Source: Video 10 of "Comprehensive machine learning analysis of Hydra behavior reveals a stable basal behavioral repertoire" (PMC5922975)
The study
The authors film freely behaving Hydra polyps, extract motion and shape features from the videos, and use machine learning, both with and without manual labels, to classify what the animal is doing.

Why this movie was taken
It is an example of trained support vector machine (SVM) classifiers applied to new data. A Hydra (AEP strain, H. vulgaris) moves in a Petri dish on a dark surface under a widefield dissecting microscope, lit from the side, so the animal is bright on a dark background. There is no fluorescent marker. Single panel. The clock at top left runs from 0.0 to 184.4 sec; recordings were made at 5 Hz. The text at lower left appears to be the predicted label; the method classifies 5 s windows. Possible classes are silent, elongation, tentacle swaying, body swaying, bending, contraction and feeding. Scale is not given, nor whether this animal received glutathione, which the authors used in some recordings to induce feeding.

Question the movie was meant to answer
What does the animal do over time, and how well does the printed label match its visible behaviour at each moment?

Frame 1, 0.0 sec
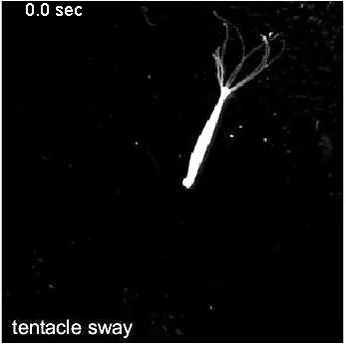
The polyp is a two-layered tube closed at one end by an adhesive foot and topped by a head, where tentacles ring the mouth. Both layers are built of epithelial muscle cells: ectodermal fibres run along the body axis and shorten it, while endodermal fibres run around it and narrow it, both acting against the fluid-filled gut as a hydrostatic skeleton. A diffuse nerve net drives them without a brain; calcium imaging in other work links separate neuronal networks to contraction and to elongation. The movie asks what sequence of behaviours this net produces, and whether a classifier using shape and motion names them correctly.

At the start the animal is extended: its column is straight and slender, tapering toward the head, so the longitudinal muscle is probably relaxed, with circular tone helping to hold the length. The small swelling at the end opposite the tentacles is the basal disc, presumably attached to the dish. About half a dozen thin tentacles are stretched out and curved in different directions, a posture that would suit prey capture by their stinging cells. The label "tentacle sway" fits this posture, but one frame cannot show movement, so silence or slow elongation remains possible.

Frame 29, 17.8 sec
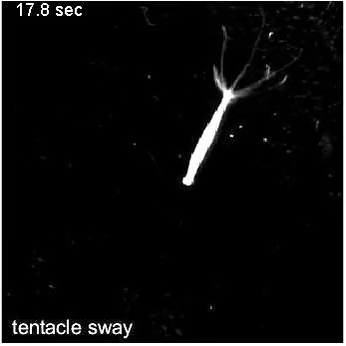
The tentacles are moving while the column's direction hardly changes, so "tentacle sway" now rests on visible motion and silence is ruled out. They act independently: those on one side swing outward from the body axis, one bends into an arch, and by 11.8 sec one on the opposite side has become short and thick while its neighbours stay long. This suggests that each tentacle's own epithelial muscle is activated locally, with longitudinal fibres shortening along one side to bend it or all around to retract it.

The column is not quite passive. It lengthens by roughly 5% over the first 9 sec, probably by low longitudinal tone with circular squeezing, and then holds. By 17.8 sec the head has dropped toward the foot, shortening the column by roughly 5%, and several tentacle bases are smeared, meaning they moved during the exposure. This could be a brief twitch or the start of a longitudinal contraction, in which ectodermal muscle would fire together along the body. Sway remains a reasonable label, but it misses the slow lengthening and would miss any contraction beginning here.

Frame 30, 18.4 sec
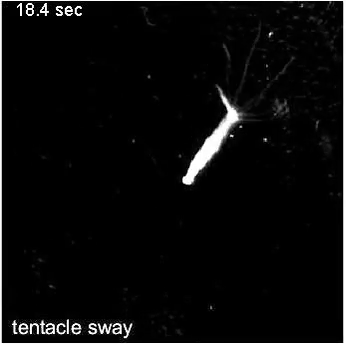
The polyp is now clearly contracting along its axis, so the small head drop at 17.8 sec was the start of a contraction. With the foot still anchored, the head is pulled toward it and the column loses roughly another 17% of its length in 0.6 sec. The column also widens, as expected when longitudinal muscle shortens a tube filled with nearly constant volume. Such speed suggests near-synchronous firing of ectodermal epithelial muscle; in other work, bursts in the contraction network accompany this behaviour. The column also tilts about its foot, possibly because one side shortens more.

The long tentacles do not shorten noticeably: their tips lag behind the head, and they straighten, as if dragged through water. Their movement is therefore now probably largely passive, with the muscle drive concentrated in the column. "Tentacle sway" no longer describes the main behaviour, perhaps because the 5 s window is still dominated by earlier sway.

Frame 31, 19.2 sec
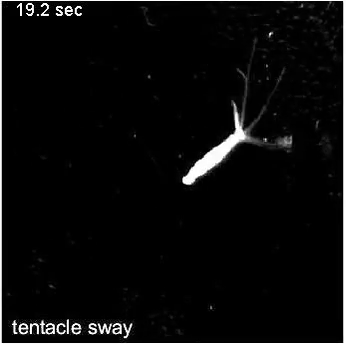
The contraction continues but slows: the column loses about another 13% of its length in 0.8 sec and thickens slightly, so longitudinal muscle is probably still active, against growing resistance from the fluid-filled gut or with declining drive. The foot has not moved, confirming that the basal disc anchors the pull.

The column now also swings by about 15° around that anchor, and this swing moves the head farther than the shortening does. Because the column stays nearly straight, the bend must lie close to the foot, where ectodermal muscle on the inner side probably shortens more than on the other. Part of the apparent shortening could instead be tilt toward or away from the camera.

The long tentacles keep their length and draw closer together, angled back against the swing, which supports passive trailing. The stubby tentacle stays retracted, neither shortening further nor re-extending. "Tentacle sway" remains inadequate: the column is driving the movement, in a mix of contraction and bending.

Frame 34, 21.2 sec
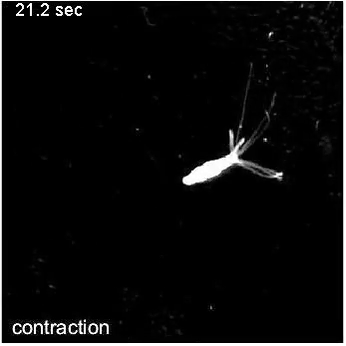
The polyp keeps contracting: the column loses about another quarter of its length in 2 sec, leaving it at roughly half its starting length. Shortening now proceeds fairly steadily rather than as one fast pull, so the ectodermal longitudinal muscle is probably being driven repeatedly, as in the contraction bursts known from calcium imaging, though no firing is visible here. The mid-column bulges as gut fluid is displaced sideways, while the region below the head stays narrow.

The swing around the foot adds about 13°, but slows from roughly 12° per sec to about 4° per sec after 19.8 sec, while the shortening keeps its pace. Bending and contraction are therefore partly separable, perhaps because muscle tension is evening out around the column.

The longest tentacle keeps its length and follows the head. The stubby tentacle, previously steady, now shortens slightly, and a second short one becomes distinct beside it; whether it retracted or was merely hidden is unclear. The label changes to "contraction" by 19.8 sec, correct but about 2 sec after onset, consistent with classification over 5 s windows.

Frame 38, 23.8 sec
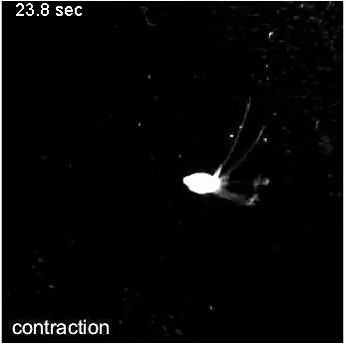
The polyp contracts in a second distinct step: the column loses only about 10% of its length from 21.2 to 23.2 sec, then roughly another quarter in 0.6 sec, ending near one third of its starting length. This slow phase and renewed jerk fit repeated volleys to the ectodermal longitudinal muscle better than steady pull, though the firing itself is inferred. The narrow region below the head is drawn into a short, wide barrel, so shortening now reaches the upper column while gut fluid pushes the wall outward.

The column also keeps swinging about the fixed foot, by roughly 30°: slowly for the first 2 sec, then by more than half of that amount during the jerk itself. Swing and shortening speed up together, so the same volley probably drives both, with muscle tension still uneven around the body.

One tentacle separates from its neighbour and curves before the jerk, possibly an active bend. The longest tentacle nearly keeps its length and trails; others blur as they are dragged, so the fate of the stubby ones is unclear. "Contraction" is correct throughout.

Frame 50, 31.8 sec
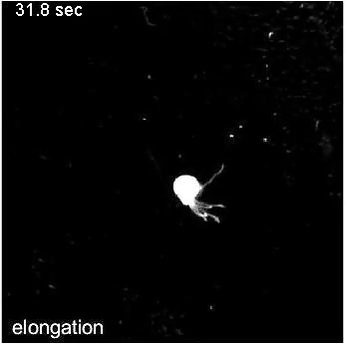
The polyp finishes its contraction by rounding into a ball, and the tentacles now join in. The column shortens from a barrel to a nearly round body by 27.8 sec while its width grows by about a sixth, as expected when muscle shortens a fluid-filled tube. It then holds this shape with little change, suggesting sustained tone. Calcium imaging elsewhere found that both epithelial layers become active during such contractions, so the circular fibres are probably not slack (PMC10942621). Tilt toward the camera could add to the roundness. The foot is hidden by the bulging column, so its anchorage can no longer be checked.

The longest tentacle, which previously trailed passively, shrinks steadily to about 40% of its visible length over 8 sec, and its neighbour shortens too. Their own longitudinal muscle is probably contracting, more slowly than the column's, although part may be foreshortened or hidden behind the ball. The head meanwhile swings on by roughly 60°, about a third of it in the first 0.6 sec and the rest slowly.

From 29.8 sec the label reads "elongation". A small head cone becomes slightly clearer by 31.8 sec, perhaps the first relaxation, but the column has barely lengthened and the tentacles are still retracting, so the label seems premature.

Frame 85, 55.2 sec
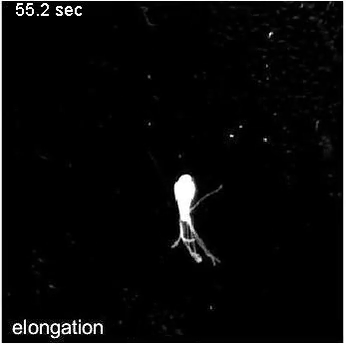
The polyp first tightens further, then begins a slow re-extension that a smaller contraction interrupts. Near 33 sec the head and tentacles jerk: the head cone is drawn in and the tentacle bases spread around it, so the clearer cone at 31.8 sec was not lasting relaxation. The side tentacle keeps shortening until about 37 sec, so the "elongation" label was premature.

From about 37 sec a neck emerges, and between 39.8 and 43.8 sec the column gains nearly half its length. The upper column thins first while the lower part stays swollen, so ectodermal longitudinal muscle is probably relaxing as endodermal circular muscle squeezes gut fluid. The basal disc reappears and stays put as the head moves away, suggesting it has kept its grip.

A quick jerk at 44.4 sec starts a contraction, while the tentacles were still extending. The column loses about a quarter by 47.2 sec and a third by 49 sec, fast at first and then slowly; "contraction" fits, probably a weaker longitudinal burst. Lengthening then resumes, and by 55.2 sec the column regains its 43.2 sec length, still well short of the start. Several tentacles also re-extend, while one stays out sideways and changes angle. "Elongation" now fits.

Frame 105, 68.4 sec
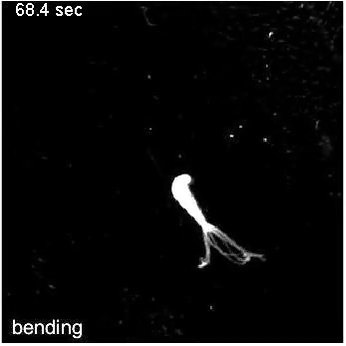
The polyp moves from elongating to bending, with the two overlapping. Up to 63.8 sec the column lengthens by roughly a fifth and its upper part slims, consistent with continued relaxation of longitudinal muscle and circular squeezing of gut fluid. The basal disc stays put. From about 61.8 sec the column leans, reaching roughly 30–35° by 68.4 sec. The upper column stays straight while the curve sharpens just above the foot, so ectodermal longitudinal fibres probably shorten locally on the inner side. This bend develops over seconds without the column shortening, unlike the swing during contraction.

The sideways tentacle swings toward the head end from 57.2 sec and joins the others by 63.8 sec, before most of the bend, so this is probably its own muscle at work. The longest tentacles extend further. "Elongation" fits at first; "bending", shown by 66.4 sec, is correct but a few seconds late. Whether the animal is searching or preparing to step remains open.

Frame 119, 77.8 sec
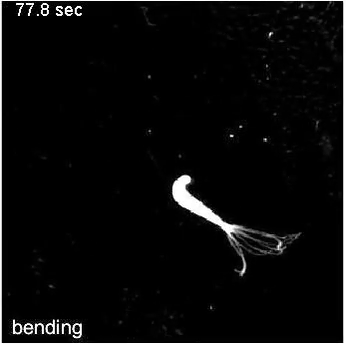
The polyp bends further and lengthens at the same time. The upper column leans about another 20°, most of it in the first 5 sec, while the notch on the inner side just above the foot deepens. The curve stays confined there, so the ectodermal longitudinal fibres on that side are probably still tightening, or holding their tension, while fibres elsewhere stay relaxed. The column also gains roughly a third in length measured along its curve and slims by about an eighth, the pairing expected if a nearly constant fluid volume is being squeezed into a longer tube; in the last few seconds lengthening is the larger change. Circular muscle probably keeps pushing gut fluid toward the head, though less tilt toward the camera could add to the gain.

The tentacles turn with the head through nearly the same angle and keep their spread, without the trailing seen during contraction, as expected if slow motion creates little drag. They also extend slightly. The basal disc holds its place and the tentacles keep moving with the head, so nothing yet suggests a step. "Bending" fits, but a single label hides the continuing elongation.

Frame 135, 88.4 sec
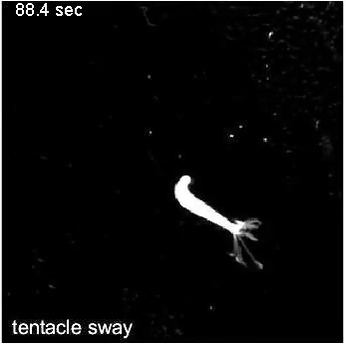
The polyp now drives its tentacles rather than its column. From about 79 sec one group of long tentacles curls from the tips almost together, and by 81.2 sec they loop back toward the mouth, one arching past the head. Each probably bends by shortening longitudinal muscle along one side, and their near-simultaneous start suggests a shared drive. They then draw in, and by 88.4 sec most extend only about half as far from the head as at the start, probably through retraction on top of curling. The tentacles on the other side stay long until 86.4 sec, though they spread apart, so control is not all-or-none.

The column hardly changes: its bend holds, it lengthens by well under a tenth, and the foot stays put. The curling is therefore active, not drag.

"Bending" stays until 84.4 sec, some 5 sec after the curling began, and "tentacle sway" then fits better. Yet inward curling resembles tentacle writhing in Hydra's feeding response. In the study's glutathione recording nearly all tentacles coil tightly at the mouth, whereas here one group stays straight, and no prey or mouth opening is visible, so feeding is possible but unlikely. The final smearing shows rapid motion, and the head has broadened, perhaps as a contraction begins.

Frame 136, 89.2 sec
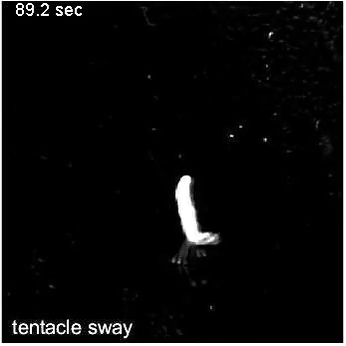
The polyp snaps out of its bend and shortens, so the broadened head at 88.4 sec probably did mark the start of a contraction. In 0.8 sec the upper column swings back by roughly 45–50°, the curve above the foot almost disappears, and the column loses about a fifth of its length, though tilt could account for part of that. The narrow region below the head thickens, as expected if ectodermal longitudinal muscle is squeezing gut fluid. The bend took over 10 sec to form, so passive relaxation of the inner fibres alone seems too slow; a burst reaching fibres around the column, including the stretched outer side, probably straightened it. The basal disc stays put and anchors the pull.

One tentacle cluster points back toward where the head had been, suggesting drag. The rest are faint and smeared by motion, so their number and length are unreliable. "Tentacle sway" no longer describes the main behaviour, probably because the 5 s window lags, as in the first contraction.

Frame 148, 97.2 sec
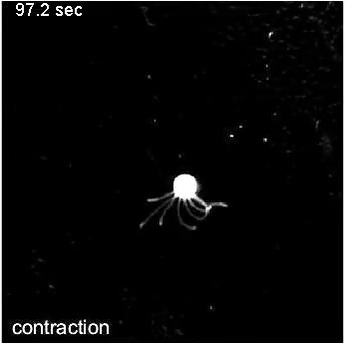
The polyp contracts in steps again and ends as a ball, repeating the pattern of the first contraction. The column loses about a third of its length by 91.8 sec, stalls, and regains nearly a fifth by 95.2 sec. It then collapses to about half of that length within 1.3 sec, and slows as it rounds up by 97.2 sec. The rebound suggests that ectodermal longitudinal muscle relaxes between volleys, letting fluid pressure or circular muscle push the head out again. The bulge sits in the lower and middle column and the region below the head stays narrow until the last step, so the upper column is again recruited, or yields, late. Calcium imaging elsewhere shows a separate foot-region circuit firing ahead of the body circuit at the start of a contraction burst (PMC8144215), which could help explain this order. The foot end holds its place until the ball hides the disc.

The tentacles stay mostly long, so this drive is largely confined to the column; in the first contraction they shortened only later. On one side they stay bunched with bent tips, then partly fan out, with no clear inward writhing to support feeding. "Contraction", shown by 90.4 sec, fits but hides the brief re-lengthening.

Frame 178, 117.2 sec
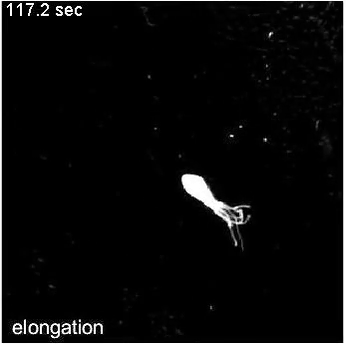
The polyp holds its contracted ball for about 12 sec, then lengthens again, as it did after the first contraction. Sustained muscle tone probably keeps it round. The tentacles move rapidly around 100.4 sec and by 103.8 sec reach only a little over half as far as before, so they again follow the column, probably by shortening their own longitudinal muscle, though foreshortening may contribute. Near 105 sec one group swings quickly across below the ball, probably as the hidden head turns.

A head cone emerges by 110.4 sec, and the body nearly doubles the ball's length by 113.8 sec; afterwards mainly the upper column slims. Relaxing longitudinal muscle and circular squeezing from the head end would drive gut fluid into the still-swollen lower column. The blunt foot end barely shifts, suggesting it is still attached, although the disc is not distinct. The head emerges roughly 55° from its heading before the ball formed.

As the head narrows, the tentacle bases draw together. Two tentacles extend while others hook inward, so control is again individual; feeding remains unproven. "Contraction" describes the hold's posture rather than active shortening, while "elongation" is timely here.

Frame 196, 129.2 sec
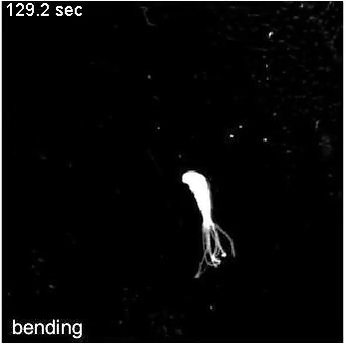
The polyp moves from elongating into a second slow bend, again doing both at once. Its upper column turns steadily by about 35° in 12 sec while its length along the curve grows by roughly a fifth and the swollen lower part slims by about a tenth. Circular muscle is probably still pushing gut fluid headward. The foot end stays put, and a curve with an inner-side notch becomes clear just above it after about 125 sec. As in the first bend, ectodermal longitudinal fibres on that side probably shorten or hold tension while the others relax, with no jerk like that of a contraction.

The hooked tentacles swing round with the head and open away from the mouth, though several tips stay curled. One appears as an arch beside the head at 127.2 sec and straightens outward by 129.2 sec, so its muscle is probably acting independently. This opening weakens the case for feeding.

"Bending" appears at about 120 sec, as the turn begins, but hides the elongation.

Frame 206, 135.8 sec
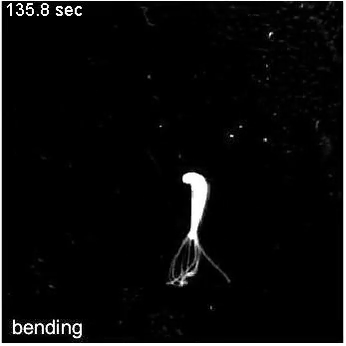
The polyp deepens its second bend while still lengthening, steadily and without a jerk. The upper column turns about another 20° in 6.6 sec and stays almost straight, while the inner notch just above the foot sharpens, so ectodermal longitudinal fibres there are probably still tightening. The foot end keeps its place. The column gains roughly 15% in length and slims, most clearly below the head, consistent with circular muscle still moving gut fluid headward, though a change of tilt could contribute.

The tentacles behave in two ways. Most swing with the head and extend, bowing outward like a basket while their tips remain curled and clustered. One on the outer side straightens, lengthens by about a third and opens away from the turning head. Drag seems unlikely to explain this at such a slow speed, so its own muscle is probably acting. The tips stay well away from the mouth, again giving no support to feeding; whether the clustered tips touch the dish, as before a step, cannot be seen.

"Bending" fits but still omits the elongation.

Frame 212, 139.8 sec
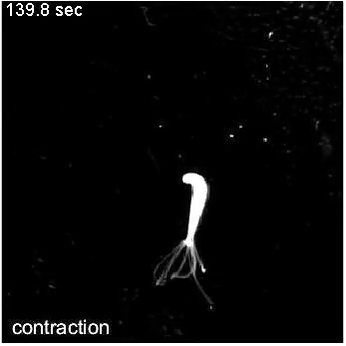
The polyp slows its bending and now acts mainly through its tentacles. The upper column turns only about 5° more and lengthens by roughly 5–10%, still slimming below the head, so circular squeezing probably continues while the inner fibres near the foot hold their tension. The foot end stays put.

From about 137 sec, one tentacle leaves the cluster and flips across to the outer side within roughly a second, ending short and straight with a bright, blunt tip. The slowly moving head could not drag it that fast, so its own muscle probably shortened, perhaps helped by release of a tip that had been caught on its neighbours. The long outer tentacle swings about 20° back toward the body axis and extends a little, another hooks toward the cluster, and the cluster loosens. No tentacle reaches the mouth.

"Contraction", shown at 139.8 sec, does not fit, because the column has not shortened. The classifier may have misread the tentacle motion, or its window may include a contraction still to come; "tentacle sway" would fit better.

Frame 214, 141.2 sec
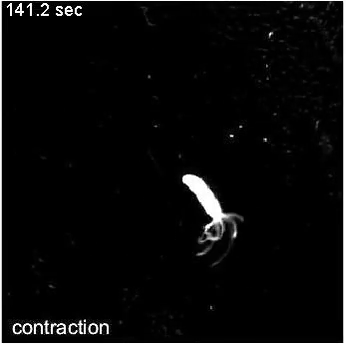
The polyp snaps out of its second bend into a third contraction, much as it left the first. The column shortens by about a quarter by 140.4 sec and a third by 141.2 sec, although tilt could contribute. Over the same time the upper column swings back by roughly 50° and the notch near the foot opens. A fast, body-wide burst in ectodermal longitudinal muscle, including the stretched outer side, is again the likely driver. The foot end does not move, so it still anchors the pull.

The slender upper column thickens within 0.6 sec, so gut fluid is displaced headward; it then tapers slightly again. The longest tentacle nearly keeps its length and curves behind the swing, as drag predicts. Others crumple into loops beside the head, so their folding does not prove feeding.

"Contraction" now fits. The contraction followed within 0.6 sec of my previous note, so the label was probably slightly early rather than misreading tentacle motion, as expected if its window included the onset.

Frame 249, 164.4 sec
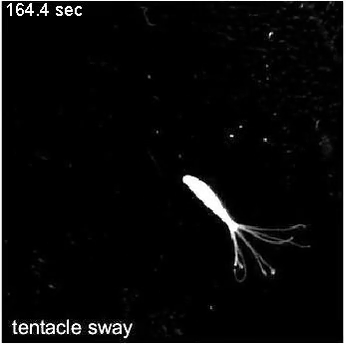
The polyp ends its third contraction early and re-extends without rounding into a ball. The column shortens by about another 15%, growing distinctly fatter, to a minimum near 143.5 sec, and has already begun to lengthen by 145.2 sec. By 149 sec it is roughly 40% longer than at that minimum, and it gains another tenth more slowly, its upper part slimming while the lower part stays swollen. The burst was probably weaker or briefer than before, letting circular muscle take over sooner. The swing overshoots by about 15–20° before partly reversing; the foot end stays put and no new bend forms.

From 149 sec activity shifts to the tentacles. The crumpled loops straighten, and the fan widens from about 45° to 90° while the column hardly turns, so this is probably the tentacles' own muscle. One bends into a U with its tip near its neighbours' but far from the mouth, again not supporting feeding.

"Elongation" fits. "Body sway", shown from 150 to 154.4 sec, is weakly supported, because the column does not swing to and fro. "Silent", shown from 155 to 159 sec, misses the spreading: the animal moves somewhat more then than under "tentacle sway" afterwards, when movement becomes slight.

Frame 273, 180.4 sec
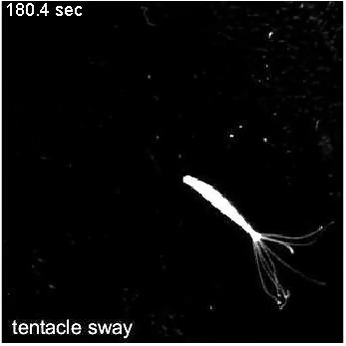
The polyp resumes elongating while its tentacles act one by one. From 164.4 to 180.4 sec the column gains roughly a third in length, slowly at first, fastest between about 168 and 176 sec, and then slowly again, and its swollen lower part slims. With the foot end still in place, this suggests low ectodermal tone while circular muscle squeezes gut fluid headward. The column turns only about 5°, too little to show a new bend.

The longest free tentacle swings about 20° toward the body axis, opposite to that small turn, so its own muscle probably drives it. Two groups of tentacles with clustered tips gradually merge. After 175.2 sec one tentacle leaves them, swings outward and shortens by roughly 40%, its tip thick and bright. As near 137 sec, local longitudinal contraction is likely, perhaps with release of a caught tip. No tips reach the mouth.

"Tentacle sway" fits, especially late. The label reads "elongation" only from about 165 to 169 sec, before the fastest lengthening, so it misses most of the elongation.

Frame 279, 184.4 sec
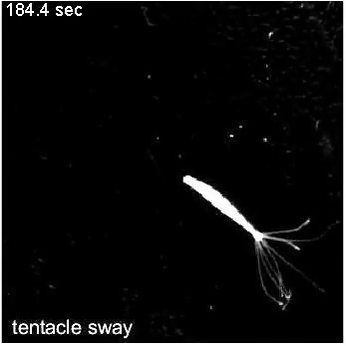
The polyp keeps its column nearly still and works its tentacles singly. One outward-pointing tentacle shortens steadily by about 20% over 4 sec, swings roughly 10° away from its neighbours and grows brighter, probably because its own longitudinal muscle contracts and packs the tissue more densely. A faint long neighbour stays extended. The tentacle that retracted before 180.4 sec has stopped shortening: its hooked tip straightens and it lengthens slightly, so adjacent tentacles are in opposite phases. The longest free tentacle drifts only about 5°, and the clustered tips hardly move, far from the mouth, so feeding remains unsupported.

The column gains only 2–3% and its foot end stays put, so elongation has nearly stopped and drag cannot explain the tentacle movements. "Tentacle sway" fits well.

Tentacle shortening was also seen before each of the three large contractions, which might hint at rising excitability. But the smaller contraction near 44 sec began while tentacles were extending, so the link is weak, and the movie ends before showing whether another contraction follows.

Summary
The polyp moves by setting its epithelial muscles against a fluid-filled gut: longitudinal shortening makes it short and wide, circular squeezing makes it long and thin. Movement shows this mechanically; nerve and muscle activity are inferred, and calcium imaging elsewhere finds both muscle layers active in contractions (PMC10942621). Its foot appears to hold one place throughout.

- 0–17.8 sec: the column stays extended, lengthening by about 5%, while the tentacles move individually.
- 17.8–37 sec: it contracts in steps into a ball, with a last jerk near 33 sec; the tentacles retract later.
- 37–79 sec: it re-extends, with a smaller contraction from 44.4 to about 49 sec, then bends slowly above the foot from about 62 sec.
- 79–88.4 sec: one group of tentacles curls together and retracts.
- 88.4–110.4 sec: it snaps out of the bend and contracts into a ball, rebounding briefly on the way and holding the ball for about 12 sec.
- 110.4–139.8 sec: it elongates and bends again.
- 140.4–143.9 sec: a third large but shallower contraction straightens it.
- 143.9–184.4 sec: it re-extends to roughly 90% of its starting length, with tentacles working singly. Its head now points about 105° from its first heading.

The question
The movie answers this partly. The behaviour sequence is clear, and the label usually names a visible component. "Contraction" fits at 23.8 sec, "bending" at 135.8 sec and "tentacle sway" at 184.4 sec. The label changes only at multiples of 5 sec, so each block gets one name and apparent delays follow from where an onset falls. Contractions that began late in a block (17.8, 44.4 and 88.4 sec) were named only in the next one. The one at 140.4 sec, early in its block, was named about 0.6 sec before it began. Other errors are not explained this way: "elongation" from 29.8 sec preceded real lengthening by about 7 sec, "body sway" at 150–155 sec was weakly supported, and "silent" at 155–160 sec covered more movement than the "tentacle sway" block after it. One label also hides overlapping behaviours, such as elongation during bending. No feeding label appears, and no convincing feeding: in the study's glutathione recording nearly all tentacles coil at the mouth, which never happens here. One animal, without frame-by-frame human scoring, cannot give an accuracy rate.

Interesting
1. Both slow bends form just above the foot, but the inner side appears to switch between 88.4 and 135.8 sec. The side of muscle drive near the foot may therefore vary. A separate motor circuit in the foot region is known (PMC8144215), though not tied to bending. I am confident of the location, less of the switch, because the column could have twisted. Marking one flank and imaging epithelial calcium would test it.

2. In the two contractions that end in a ball, the longest tentacles shorten seconds after the column, and neighbouring tentacles often act in opposite ways. Tentacle and column muscle may have separate drive. I am fairly confident of the delay, though foreshortening contributes. Two-angle filming with calcium imaging of both regions would help.

3. Tentacle shortening precedes each of the three large contractions, near 11.8, 79–88 and 137 sec. Local activity might raise the chance of body contraction, or both might reflect rising excitability. Confidence is low: the smaller contraction at 44.4 sec began while tentacles were extending, and tentacles also shortened late without a visible contraction. Long recordings could test prediction; stimulating or removing tentacles could test cause.

